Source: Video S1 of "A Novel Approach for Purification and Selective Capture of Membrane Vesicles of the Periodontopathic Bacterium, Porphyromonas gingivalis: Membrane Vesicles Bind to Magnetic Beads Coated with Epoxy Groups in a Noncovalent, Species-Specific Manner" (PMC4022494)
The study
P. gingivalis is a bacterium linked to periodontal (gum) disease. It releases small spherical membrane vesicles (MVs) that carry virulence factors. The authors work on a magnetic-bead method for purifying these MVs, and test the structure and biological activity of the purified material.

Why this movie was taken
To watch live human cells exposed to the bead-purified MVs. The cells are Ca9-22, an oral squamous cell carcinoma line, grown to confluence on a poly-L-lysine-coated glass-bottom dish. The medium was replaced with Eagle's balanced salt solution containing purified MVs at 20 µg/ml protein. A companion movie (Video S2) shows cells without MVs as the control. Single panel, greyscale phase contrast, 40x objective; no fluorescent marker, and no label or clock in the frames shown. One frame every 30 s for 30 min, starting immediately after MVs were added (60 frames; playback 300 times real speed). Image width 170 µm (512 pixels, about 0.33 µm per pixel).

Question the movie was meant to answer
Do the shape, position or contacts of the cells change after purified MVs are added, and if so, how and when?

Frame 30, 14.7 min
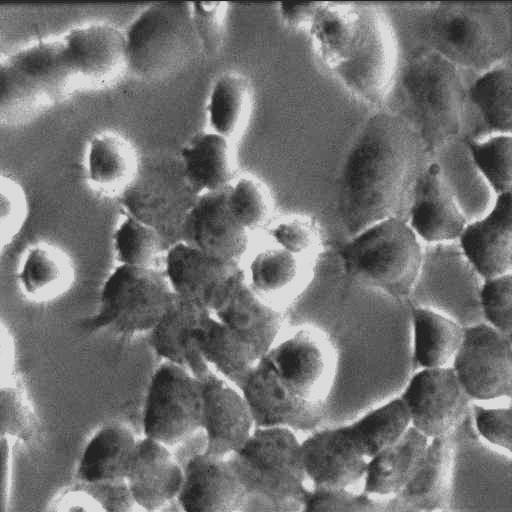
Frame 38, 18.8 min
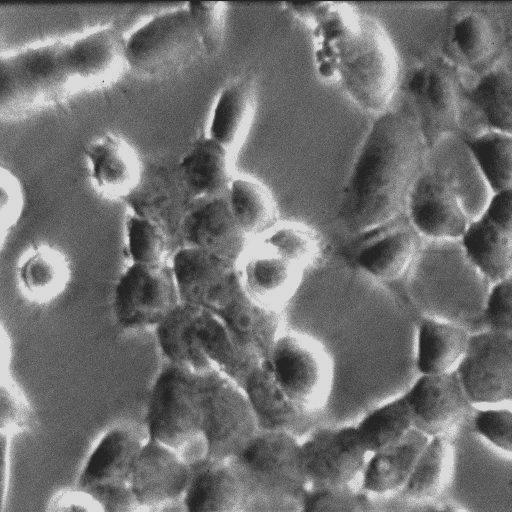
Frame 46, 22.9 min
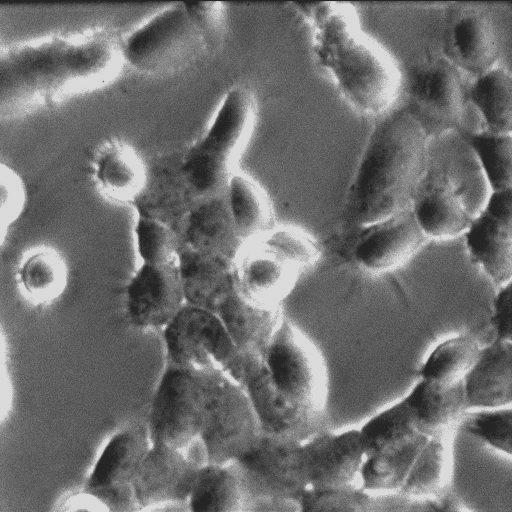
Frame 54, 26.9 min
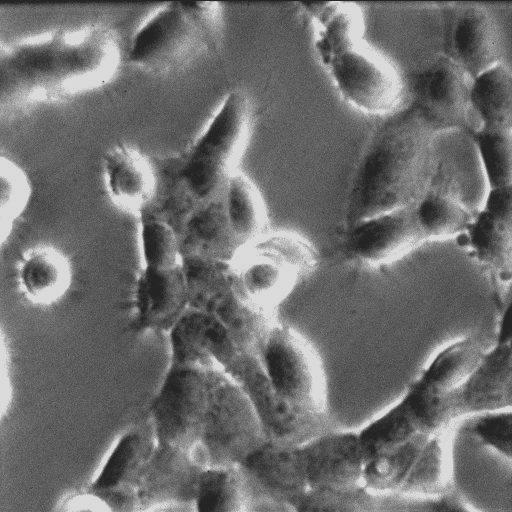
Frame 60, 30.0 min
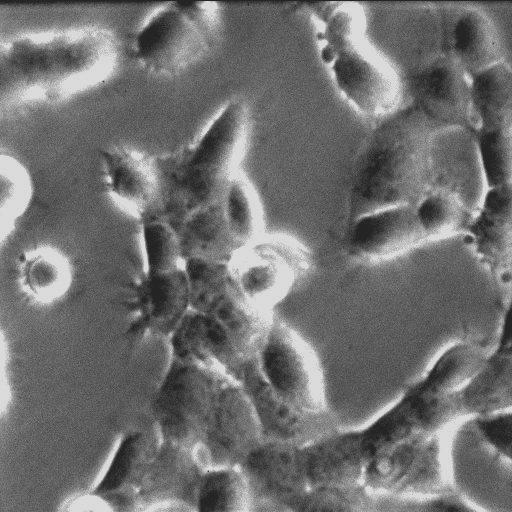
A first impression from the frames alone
A late-responding cell appears to flatten again and extend over an enclosed gap while the rest of the sheet stays contracted. Seen: this cell narrows into a compact oval up to about 18.8 min. From about 22 min it looks broader, flatter and more textured, and grey cytoplasm progressively occupies the pale opening beside it, so by 29-30 min cell material spans most of that space. The notes describe only compaction here. Inference: some cells may keep or regain enough adhesion and actin protrusion to respread, perhaps because vesicle proteases are locally exhausted or the enclosed gap is sheltered. Alternatively, tension from the neighbours on both sides could stretch the cell passively.

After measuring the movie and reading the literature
Apparent late re-flattening of a cell not borne out
One flat cell seems to spread again and fill a hole after vesicle treatment, but tracing shows its edge shifting a few micrometres over a shrinking neighbour, while the hole stays mostly open and the cell gains no measurable area.

The first reader saw a large flat cell compact until about 19 min, then appear to flatten and push cytoplasm across a pale opening beside it. The proposed meaning was that some cells regain adhesion and respread.

The limits come first. This is one cell in one treated movie, outlined by eye and not blind. Without a membrane label, the owner of the grey fringe in the opening cannot be tested, and nothing here tests a mechanism.

Part of the appearance is there. Between frames 39 and 60 the cell's lower right border moves 4-7 um to the right, and the cell becomes 3-4 um wider there. Its interior becomes less shaded and slightly more granular. No frames are repeated, and drift is too small to account for the shift.

The stronger claims fail. The outlined footprint is 729 um2 at frame 38, 693 at 52 and 723 at 59, a change smaller than the tracing error of 30 to 90 um2. While the right side advances, the left margin moves inward. The smooth, dish-grey area in the opening is 100 um2 at frame 38 and 104 at frame 60, or 140 and 131 with a looser threshold. Pasting cell texture over the opening drops that area to 13-25 um2 when most of it is covered, so a real fill of that size would be seen. A creep of about 3 um at the left rim would be missed.

Some measurements lean the other way. Gap area dips by a quarter to a third between frames 48 and 55 before partly recovering. From frame 52 to 59 the outlined area rises 4%, within error. In the last frames the border between the flat cell and the fringe is blurred. A small active protrusion therefore keeps a probability of about 20%.

The fringe itself looks continuous with the small dark cell below the opening and is already present by frames 34-44. The best-supported reading, at about 72%, is that the flat cell shifts toward or over this contracting neighbour. Whether it slides, is pulled, or crawls is untested. By eye, flat cells also shift in the untreated movie, which opens no such gap.

The paper reports rounding and detachment, and prints this field in Fig. 4D, where at 30 min the opening is still visible. The nearest other paper opened shows detachment of the same cell line and inhibited wound closure. Nothing new is established.

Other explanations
(a) Modest active spreading of the lower-right lobe over the small cell or just into the rim of the gap. For: 4-7 um edge advance, 3-4 um widening, the f48-55 dip, small late rise in outlined area. Against: no footprint gain beyond error, no fill of most of the gap. About 20%. Local exhaustion of proteases is untested.
(b) Passive stretching between neighbours. For: the gap's right rim also moves (y=160, 474 to 479). Against: no clear net elongation. Not separable from sliding without a membrane or actin label; may be part of the best explanation.
(c) A thin lamella across the opening, invisible in phase contrast. Against: grey level and texture close to bare dish. Not excluded; about 5%.
(d) Focus or illumination change. Noise and interior contrast change over the movie, so it may add to the 'flatter' look; it does not explain the edge shift. As the sole cause, about 3%.

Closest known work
Nearest opened: PMC7755767 (passages): P. gingivalis detaches Ca9-22 and HO-1-N-1 cells, and supernatant of a mutant with high gingipain activity strongly inhibits wound closure. Same cell line and protease theme; differs in using whole bacteria or supernatant, and no respreading in the passages read. PMC4022494 (opened, passages): same movie; rounding and detachment only. Not opened, seen as search openings: PMC12527913, epithelial gaps closing by crawling or purse-string; PMC3086868, cells on low-adhesion surfaces small and round with variable protrusion. What is left as new: nothing established; at most one cell's edge shifting a few um late in exposure.

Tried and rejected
Edge picks that jumped between margins (y=160 f45; y=190 f57-60) are not used for widths. The strictest threshold lost the gap seed in several frames; the per-frame test used the two others. The 'bare dish L' box contained a halo and was dropped. A field-wide map of ground lost and regained (f38-40 average to f58-60 average: 2608 um2 newly bare, 521 um2 newly non-bare) was not counted as respreading, because halos and moving cells also cover bare ground; its largest patches are elsewhere, none at this opening among the 12 largest. No other cell was traced, so there is no count of respreading cells. No paper matched respreading under vesicles.

